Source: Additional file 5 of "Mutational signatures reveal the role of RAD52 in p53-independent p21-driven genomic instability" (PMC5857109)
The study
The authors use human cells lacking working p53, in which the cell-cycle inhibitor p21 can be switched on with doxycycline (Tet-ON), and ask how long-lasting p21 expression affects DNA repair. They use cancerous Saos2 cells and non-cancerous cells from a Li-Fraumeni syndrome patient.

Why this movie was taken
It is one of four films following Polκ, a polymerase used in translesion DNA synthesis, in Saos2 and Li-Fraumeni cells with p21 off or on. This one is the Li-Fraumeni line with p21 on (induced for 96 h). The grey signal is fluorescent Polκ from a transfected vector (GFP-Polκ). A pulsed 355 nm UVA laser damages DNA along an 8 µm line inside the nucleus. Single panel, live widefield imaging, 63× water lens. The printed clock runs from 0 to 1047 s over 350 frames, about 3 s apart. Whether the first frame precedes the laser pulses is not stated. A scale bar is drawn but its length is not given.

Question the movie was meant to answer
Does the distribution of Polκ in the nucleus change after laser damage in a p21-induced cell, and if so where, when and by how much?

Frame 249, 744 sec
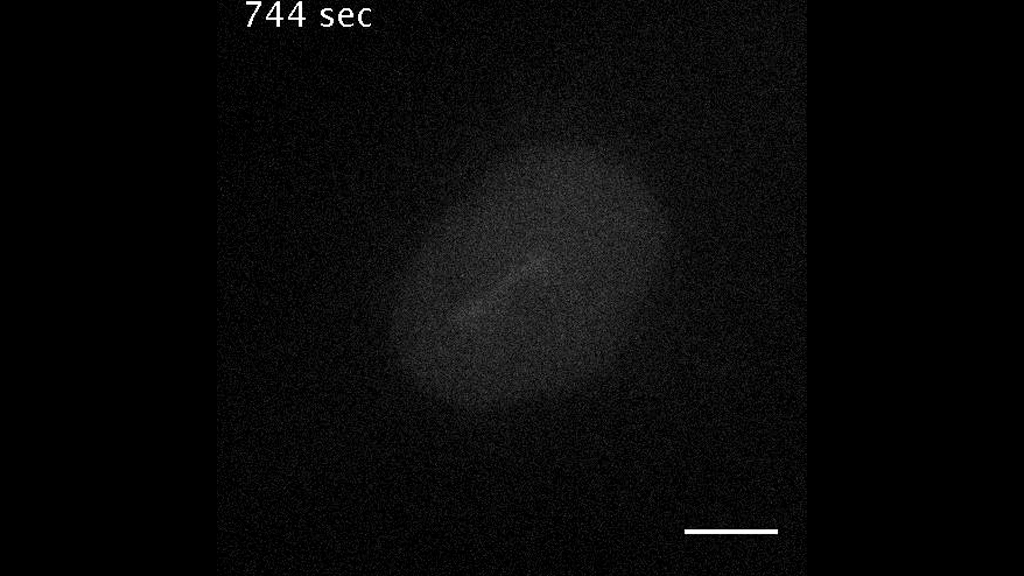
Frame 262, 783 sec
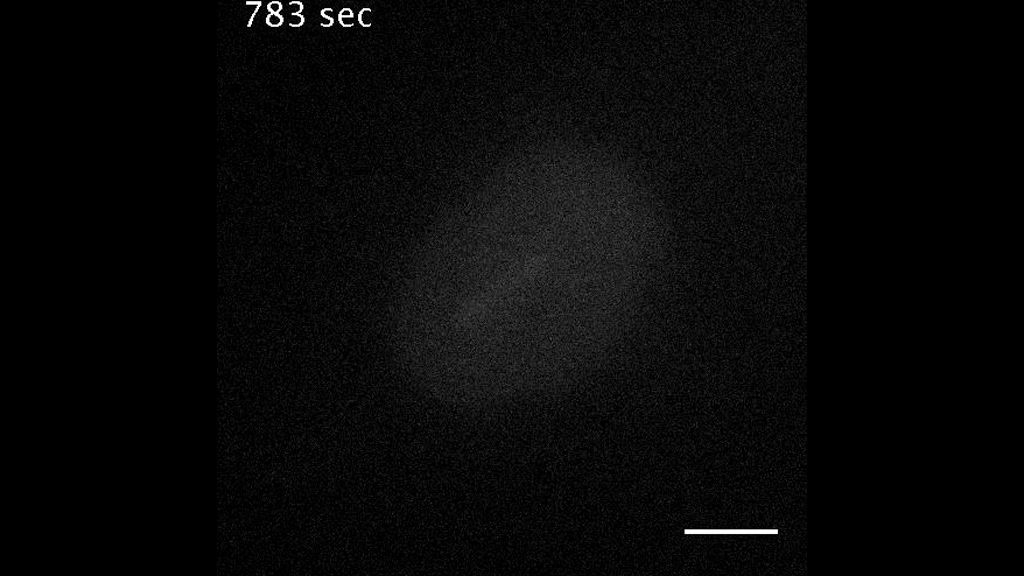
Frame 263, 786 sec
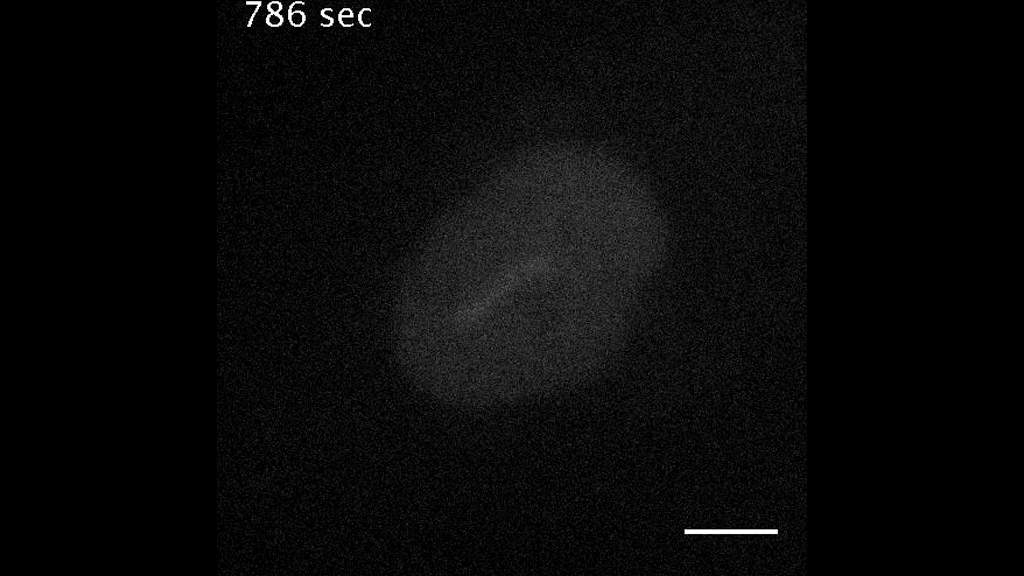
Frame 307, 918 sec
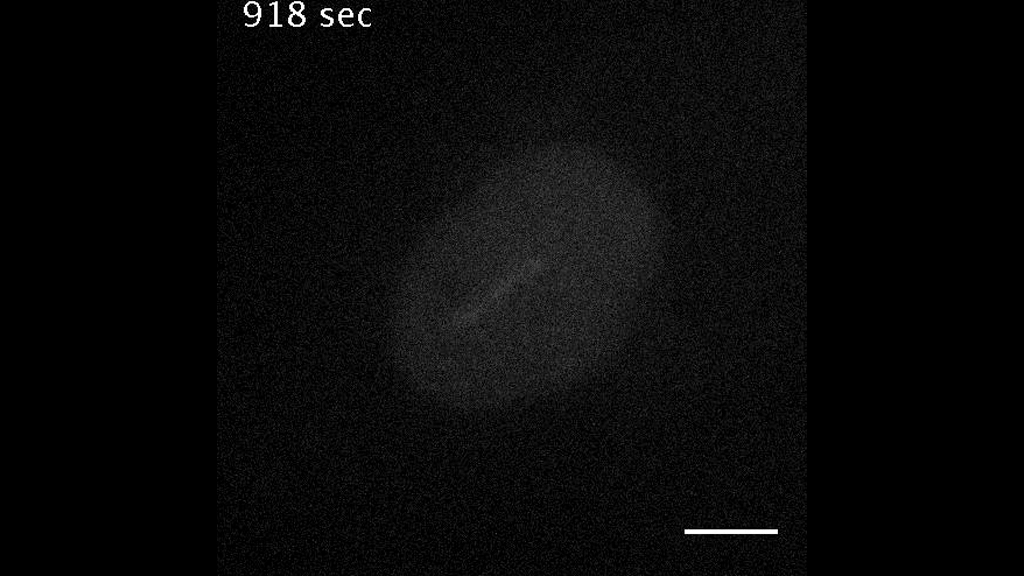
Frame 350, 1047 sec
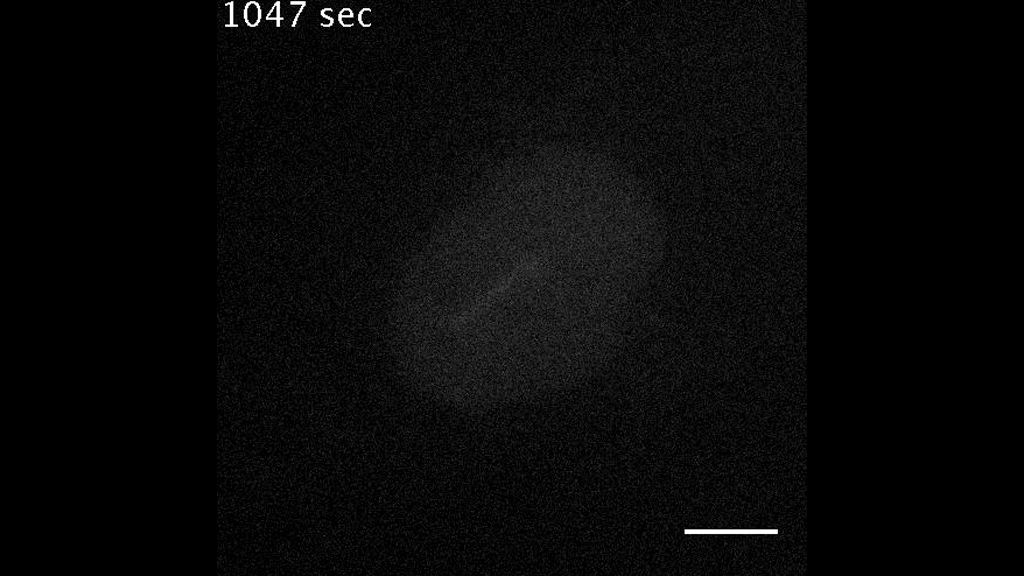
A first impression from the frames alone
Polκ share at the line reaches a plateau with no decline to 17 minutes, whereas the p21-off companion cell declines. Seen in frames: from 786 s to 1047 s the stripe stays about 40% above its flanks at fairly steady focus while stripe and nucleoplasm fade at the same rate. From the earlier summary, the p21-off film of the same line peaks near 36% within one to two minutes and falls to about 13% by 13-15 minutes. Peak shares are therefore similar, and the main difference is timing. A simple p21 blockade of PCNA predicts less Polκ, not a similar amount held later and longer. Guess: repair synthesis finishes more slowly with p21 on, so gaps stay open and keep recruiting Polκ. One cell per condition makes this a lead only.

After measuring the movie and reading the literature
Repair polymerase stays at damage; p21's role unproven
In one filmed cell with p21 switched on, the repair polymerase Polκ builds up slowly along the laser-damaged line and holds steady to 17 minutes, the only one of four filmed cells not to fall from its peak, but the other p21-on cell does fall, so the holding cannot be credited to p21.

First, what speaks against the claim and what cannot be tested. The claim is that p21 makes Polκ stay longer at damage. It needs several cells per condition filmed past 450 s, p21 staining of the filmed cell, and a measure of repair synthesis at the line; none is available. The one control in hand, the Saos2 pair, goes against it.

p21 binds PCNA, the ring on which Polκ docks, and the paper reports less Polκ at laser damage with p21 on. In this p21-on Li-Fraumeni cell the line fills slowly, to 8% above its flanks at 100 s, then stands 35-38% above them from 786 to 1047 s. That plateau is real: slope +0.43 points/min (95% 0 to 0.85), stable to background choice and to three ways of measuring. A gentle decline, 0.6 points/min or less, would have been missed. The exact height is less secure, because refocusing lifted the share by 4-12 points at three moments.

Across the four Polκ films this is the only cell not to fall from its peak: end/peak 0.96, against 0.29 (its p21-off partner), 0.66 (Saos2 off) and 0.63 (Saos2 on). The partner's fall is genuine, since blurring its early stripe to the same height gives a wide stripe, while the real one narrows. These results favour the first reader. But one of two p21-on cells declines, and by the paper's formula it declines more than Saos2 with p21 off (0.45 against 0.77). In 786-897 s no cell of the four shows a clear decline.

The published Li-Fraumeni means show p21-off cells rising without decline and above p21-on cells to the end of the plot, read as about 450 s. The declining partner is therefore an unusual p21-off cell, at least until then. At 450 s the two filmed cells are level (26% and 28%).

On mechanism, the paper plots slower excision repair with p21 on, over 24-48 h, which fits the guess; stable p21 on PCNA is elsewhere reported not to affect repair synthesis, which does not. Slow, stable loading of PCNA and wide cell-to-cell spread are ordinary alternatives.

Conclusion: the observation is confirmed in one cell. Slow early loading agrees with the paper. Longer holding caused by p21 is not supported; a late crossover in Li-Fraumeni cells remains possible, at about 10%.

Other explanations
1. p21 slows repair, so gaps stay and Polκ is held (first reader): about 12%. For: main holds (1 cell); Fig. 3b plots slower NER adduct loss in induced Li-Fraumeni and Saos2 cells, over 24-48 h. Against: Saos2 p21-on cell declines; p21-off mean does not fall; stable p21 on PCNA is reported not to affect repair-associated unscheduled synthesis while blocking Y-polymerase recruitment (PMC3737556).
2. Slow loading shifts the whole curve and the film ends before the fall: about 30% as a contributor. For: PCNA loads slowly and stays at laser sites (PMC2039748). Against: flat from 447 s apart from focus steps. Compatible with single-cell variation.
3. The plateau is wholly focus, bleaching or background: about 5%. For: focus steps, 82% bleaching, clipped black pixels; the edge measure did not show the drift before the last refocus (0.0345 to 0.0349 while share fell from 35 to 30), so 'focus' there is inferred from the recovery and the brighter nucleus at refocus. Against: the stripe is in plain view to frame 350 and the plateau survives three background settings and three measures.
4. The companion's decline is defocus: about 3%. Rejected by the blur test.
5. p21 not induced in this cell: about 10%, cannot be tested; slow early rise speaks against it.

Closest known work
Nearest: source paper PMC5857109 (opened): same cells and assay; less Polκ with p21 on, neither mean declining within the plot. Left as new: one p21-on cell followed to 1047 s without decline.
PMC3737556 (opened by passages): stable p21 blocks and endogenous p21 delays GFP-Polκ foci after UV; same polymerase, a delay; differs in being fixed UVC replication foci over hours.
PMC2039748 (opened by passages): PCNA loads slowly and is stably held at laser sites, XRCC1 peaks at 1-2 min; other proteins, 405 nm laser, 5 min span.
PMC6284507 (opened by passages): large cell-to-cell differences in laser-recruitment kinetics; overexpressed ALC1 is held longer; other proteins.
PMC9267019 (review, opened by passages): p21 goes to laser sites via PCNA; no prolonged Polκ holding in the passages read.

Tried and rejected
Companion decline as a defocus artefact: rejected by blurring its own early profile. Background as sole cause: rejected by scaling it 0-1.5x. Duplicate frames: none. Saos2 pair as support: it does not support. Fixed-width share alone: too focus-sensitive, two further measures added. Edge sharpness as a complete focus record: insufficient, it missed the drift before the last refocus. Rad52 films as controls: different protein, viewed only, no number used.

